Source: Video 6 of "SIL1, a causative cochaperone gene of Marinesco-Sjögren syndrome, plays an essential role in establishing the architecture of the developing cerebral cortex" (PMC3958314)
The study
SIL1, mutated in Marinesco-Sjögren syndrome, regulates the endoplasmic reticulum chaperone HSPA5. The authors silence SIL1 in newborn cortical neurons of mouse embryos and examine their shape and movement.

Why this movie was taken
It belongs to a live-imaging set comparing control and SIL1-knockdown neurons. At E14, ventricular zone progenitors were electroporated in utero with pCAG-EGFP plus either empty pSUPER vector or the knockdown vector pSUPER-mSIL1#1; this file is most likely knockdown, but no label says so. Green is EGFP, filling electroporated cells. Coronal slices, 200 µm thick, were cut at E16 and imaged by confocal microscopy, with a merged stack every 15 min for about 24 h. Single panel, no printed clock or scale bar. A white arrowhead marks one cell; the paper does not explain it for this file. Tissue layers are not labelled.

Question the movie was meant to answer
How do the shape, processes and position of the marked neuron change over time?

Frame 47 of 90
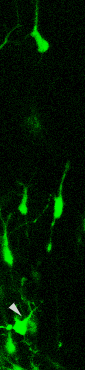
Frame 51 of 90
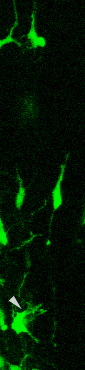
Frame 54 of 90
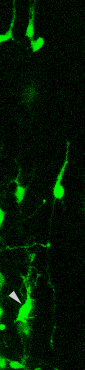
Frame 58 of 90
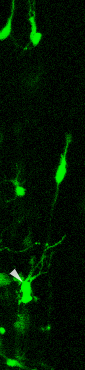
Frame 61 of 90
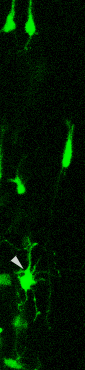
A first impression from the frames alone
A leading branch of the arrowed neuron reaches the bead on a predecessor's trailing process just before its clearest early nucleokinesis. Seen: the bead left on the larger neuron's trailing process stays nearly in place. A fine sideways process ends at it in frame 54, and the tip of the arrowed neuron's oblique branch coincides with it in frame 56. By frame 58 the branch continues beyond that point, and the soma makes its jump over about 57-59. Established: contact with pioneering axons in the intermediate zone can promote polarisation of multipolar neurons. Inference: the trailing process, probably a nascent axon, may give later neurons adhesion or a cue. The merged stack could make separate depths look like contact.

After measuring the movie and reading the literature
Neuron branch touching a neighbour's tail before jumping
In one stalled young brain neuron, a branch overlaps a bead on a neighbour's tail just before the cell body jumps, but an equal jump came before that overlap and such overlaps are nearly constant, so the movie does not show that touching triggers movement.

The tests that would settle this, unmerged planes, two colours and removal of the process, cannot be run on this file, and the event is one cell and one bead. What follows is about order in time only.

The movie shows a newborn cortical neuron lacking SIL1 that stays multipolar while neighbours pass it. Its cells match Fig 9D, lower row, and the supplement describes Video 4 as a stranded SIL1-deficient neuron, so this is most likely Video 4, not Video 6.

The first reader saw a branch reach a bead on a larger neuron's rear process just before the soma jumped. In the merged image this happens. The bead stays near x 48, y 244 as the larger soma rises. A process from the left of the field ends there in frames 53-54 and draws back. The arrowed cell's branch arrives in 56-57 and extends past it in 58 with a bend. The soma then moves 7.0 and 7.6 px, while neighbouring cells show no net drift.

The idea that contact prompts the jump is not supported. An equal pair of steps, 7.3 and 7.2 px, came in frames 53-55, before the branch reached the bead. Crossings of the same rear process at 49-50 and 60-67 went with small steps. Over 23 steps with crossings called by eye, large steps followed a crossing in the previous frame in 4 of 18 cases, and followed none in 2 of 5; a stricter call gave 2 of 13 and 4 of 10.

Some results go the other way. With a three-frame window the count is 6 of 21 against 0 of 2, so nearly every jump follows some crossing; but so does nearly every frame, leaving no useful comparison. A branch also reached the lower end of the rear process in frame 52, before the first jump. A weak effect is not excluded.

Touch is unproven: 20 planes over 50 µm were merged and both cells carry the same GFP. The rear process is radial and its lower end seems to rise after frame 56 (weak tracking), unlike a growing pioneer axon.

The larger neuron jumped with the arrowed cell at 57-60 and 69-70 (correlation 0.33, p 0.04). This is one pair, found after looking, and absent at 53-55.

The source reports irregular movement but not this overlap. Reviews describe probing multipolar cells and horizontal TAG1-bearing axons that help them form axons, a different geometry and outcome. My view is ordinary exploratory branching with intermittent soma jumps, about 80% likely.

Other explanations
1. Overlap at different depths, no touch. About 50% for the bead event itself; compatible with the best explanation. For: 20 planes over 50 µm were merged and both cells carry the same GFP. Against: two-frame pause and bend at the bead. Undecidable here.
2. Real contact with the rear process that helps traction or triggers jumps. About 8%. For: 56-57 then 58-59; also 52 then 54-55; the bend. Against: the bead was not touched before the equal first jump; crossings at 49-50 and 60-67 without jumps; no excess of jumps in the frame after a crossing.
3. A shared local influence moves both cells. About 8%. For: the larger neuron also jumps at 57-60 (9.9, 6.7, 8.0, 6.4 px) and 69-70, with the arrowed cell; zero-lag correlation 0.33, circular-shift p 0.04, one pair of cells. Against: found after looking, several lags inspected, absent for the 53-55 jump. Whole-field drift is not seen at 56-60.
4. The rear process is a growing pioneer axon acting as a cue. Under 5%. Its lower end stays near y 343-346 to frame 55, then appears to rise (about 319 at 63) as its soma rises; tracking at 56-62 is weak. It is radial, unlike the horizontal axons of the proposed cue. Its identity as axon is untested.

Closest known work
PMC4231986 (opened), nearest: review; multipolar cells extend and retract processes and move erratically. It describes Namba et al. 2014: nascent axons align with TAG1-bearing corticofugal axons; TAG1 loss blocks axon formation and radial migration, but TAG1 is thought unlikely to regulate radial migration directly. Same: a multipolar neuron meeting another cell's process. Different: horizontal axons inducing an axon, not a radial rear process preceding a soma jump. Left as new: only the single projected bead overlap, without demonstrated effect.
PMC5472699 (opened): review; TAG1-dependent contact with earlier neurons' horizontal axons may specify the axon; radial glial contact is an alternative. Same differences.
PMC3958314 (source, opened): irregular movement of stranded SIL1-deficient cells.
PMC3904877 (L1cam in locomotion; not opened, search result): adhesion molecule needed for migration.
Namba et al. 2014 was not read directly, only through the reviews.

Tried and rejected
Whole-field drift as cause of the 57-59 jump: rejected, neighbouring cells stay put. Phase correlation was not used as a drift test because moving cells dominate it. The bright round particle was a poor reference because the tracker jumped at the image edge. The rear process was too faint for an automatic crossing detector, so crossings were called by eye and retested with a stricter set and three step thresholds. Thresholded tip tracking missed thin tips. The first blurred-cell tracker locked onto the arrowed soma and was redone. Movement of the small upper neuron at 69-70 was not used because the tracker may have switched cells.

